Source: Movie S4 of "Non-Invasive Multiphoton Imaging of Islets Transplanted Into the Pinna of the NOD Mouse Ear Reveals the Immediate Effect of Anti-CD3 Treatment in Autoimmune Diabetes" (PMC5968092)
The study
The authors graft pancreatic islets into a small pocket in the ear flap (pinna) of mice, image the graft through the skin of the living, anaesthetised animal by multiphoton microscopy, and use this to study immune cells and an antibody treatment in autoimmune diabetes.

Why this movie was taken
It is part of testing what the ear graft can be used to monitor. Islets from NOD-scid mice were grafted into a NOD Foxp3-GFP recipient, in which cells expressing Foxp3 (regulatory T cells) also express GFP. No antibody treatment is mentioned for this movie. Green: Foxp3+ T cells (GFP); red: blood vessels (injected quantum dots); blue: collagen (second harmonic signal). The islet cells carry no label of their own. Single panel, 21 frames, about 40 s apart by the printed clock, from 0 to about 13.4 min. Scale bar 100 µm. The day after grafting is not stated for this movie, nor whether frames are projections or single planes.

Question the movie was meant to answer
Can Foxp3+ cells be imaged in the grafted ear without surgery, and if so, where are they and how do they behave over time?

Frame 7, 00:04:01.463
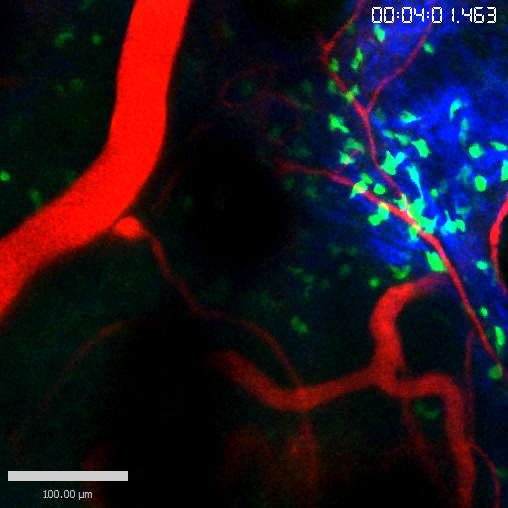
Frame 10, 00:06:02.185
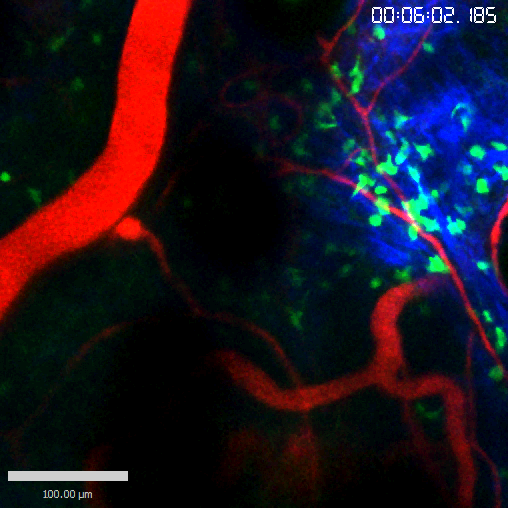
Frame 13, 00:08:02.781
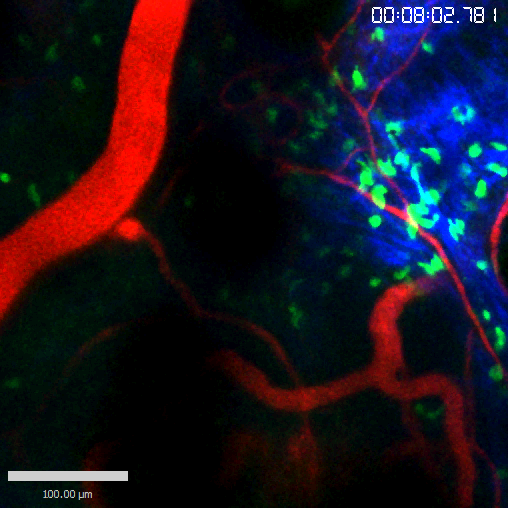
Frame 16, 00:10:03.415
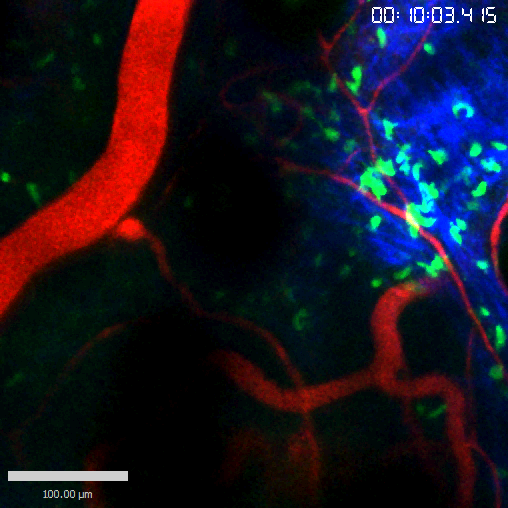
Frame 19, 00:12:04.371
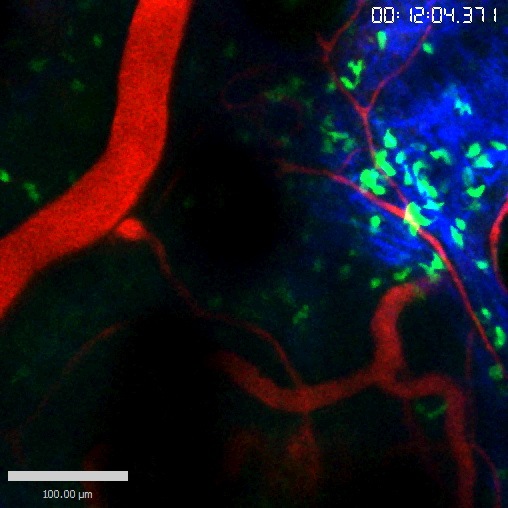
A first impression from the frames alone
Transient ring of Foxp3-GFP signal about 18 µm across around a GFP-negative core. A cell bends into an arch (frames 8-10), the outline closes to a near-complete ring (frames 11-15), opens to a crescent (frame 16) and then collapses into a small irregular body (frames 17-19). The ring lasts about three minutes. The dark core is the size of a large leukocyte or a small structure in section. One reading is one or two regulatory T cells wrapping an unlabelled cell, which could bring the whole contact area to bear on an antigen-presenting or effector cell. Crawling around a fibre bundle, nerve or lymphatic cut across would look alike.

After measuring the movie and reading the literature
Two regulatory T cells briefly outline a ring
Once, in one movie of a live mouse ear graft, two green regulatory T cells came together into a ring about 18 µm across and parted again after about three minutes; what lies in the 7 µm dark centre, if anything, cannot be told from this movie.

What cannot be tested comes first. This file has no depth information and no label for the ring's centre, and I did not measure how often two touching cells enclose a gap by chance. The test I could run, whether collagen signal marks a structure in the centre, came out negative. Everything below rests on one event in the one Foxp3-GFP movie.

The ring itself is real. Tissue drift is at most half a pixel. The outline is closed in 5 of 21 frames (11-15), or 4 under a stricter rule. In frames 10-16 the rim reads 130-240, the core 44-64 and background 24-33; the ring is 17-20 µm across and its core 6-7.5 µm, lymphocyte-sized rather than a large leukocyte.

The first reader missed that two cells make it. Cell A, a straight rod at first, becomes an arch over frames 7-10. Cell B comes up from below and the outline closes at frame 11. It opens to a crescent at 16; a dim cell moves off from frame 15, its identity unsettled.

Is anything in the middle? Supporting it, cell A is arched before closure, and the ring is the only multi-frame enclosure in this movie; three others last one frame. Against it, the future core is partly green in frame 9, the concavity shifts about three pixels in frame 16, and green fills the core in frames 18-21. There is no vessel signal, and collagen at the core is ordinary and unchanged. A permanent collagen-poor gap lies instead under the ring's left limb, where cell A started, so its curve may simply follow the matrix.

No repeat was found in five other movies, but only S2 is a fair negative (44/60 copied rings recovered). S3 and S5 recovered 31/60 and 20/60, S7 and S10 were not calibrated, and all label T cells generally.

The paper says only that Treg presence and behaviour can be imaged; none of Figures 1-4 or S1 shows this experiment. The nearest known work is brief Treg contacts with antigen-presenting cells in islet allografts; Tregs also swarm dendritic cells and circle hair follicles. Only the two-cell ring geometry is left as new.

My conclusion: a real, transient, two-cell outline. A real object or gap at the centre is an even bet; two Tregs truly enveloping another cell, about 13%. The observation is confirmed in outline, and its cause is open.

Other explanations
1) Chance enclosure by two crawling, bent T cells, possibly at different depths (~45%, the largest single rival). For: two cells are needed to close it; centre green before and after; 3 single-frame enclosures elsewhere in this movie (frames 3, 9, 19); Methods describe z-stacks, though whether S4 is a projection is unstated. Against: 5 consecutive frames; early arch.
2) Matrix feature: fibre bundle, nerve, lymphatic or collagen gap (~25%). For: a permanent collagen-poor gap lies at (456.5,113), under the ring's LEFT LIMB (contrast -63 to -76, lowest 0-1% of sites in all epochs), where cell A lay from the start, so the curve may follow collagen. Against a structure in the centre: contrast there is ordinary, -9 to -14 (21st-27th percentile) in every epoch, and green later fills it. Projection weakens both.
3) Unlabelled antigen-presenting or effector cell (~25%). Size fits; no label. No collagen dip when the ring forms; projection could hide one.
4) One cell with a nuclear or vacuolar hole, dying or dividing (<5%): two separate cells are seen entering.
5) Drift, splice or overlay (<1%).

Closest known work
Nearest opened: PMC9462475. Tregs in islet allografts make brief (~2 min), frequent contacts with sessile CD11c+ APCs. Same: Tregs, islet graft, minutes. Differs: labelled APCs, allograft; no wrapping in the passages read. What is left as new is only the geometry: two Foxp3-GFP cells outlining one small dark spot, n = 1.
PMC3767606 (opened): wild-type Tregs transiently arrest and swarm round antigen-bearing DCs; its 'ring' is molecular ICAM-1. It cites Onishi 2008 on Treg aggregates on DCs (not opened).
PMC8143438 (opened): Foxp3-GFP Tregs in inflamed skin sometimes travel completely round a hair follicle, a far larger structure.
PMC7393769 (opening only): T cells use matrix as scaffold in inflamed skin.
PMC5173323 (opening only): many-cell Treg ring round a tumour.
Search was limited to open PMC titles and abstracts.

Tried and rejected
Drift, splicing, vessel core: rejected. Single cell closing on itself: rejected because two separate cells enter. Permanent SHG hole in the centre: not found; it lies under the left limb. SHG drop on ring formation: not found. Strict detector missed frame 14 of the known ring. Hull-based core position in frames 6-10 measured the gap between the two cells, so it was not used. Spike-in sensitivity was modest. Which cell leaves could not be settled.

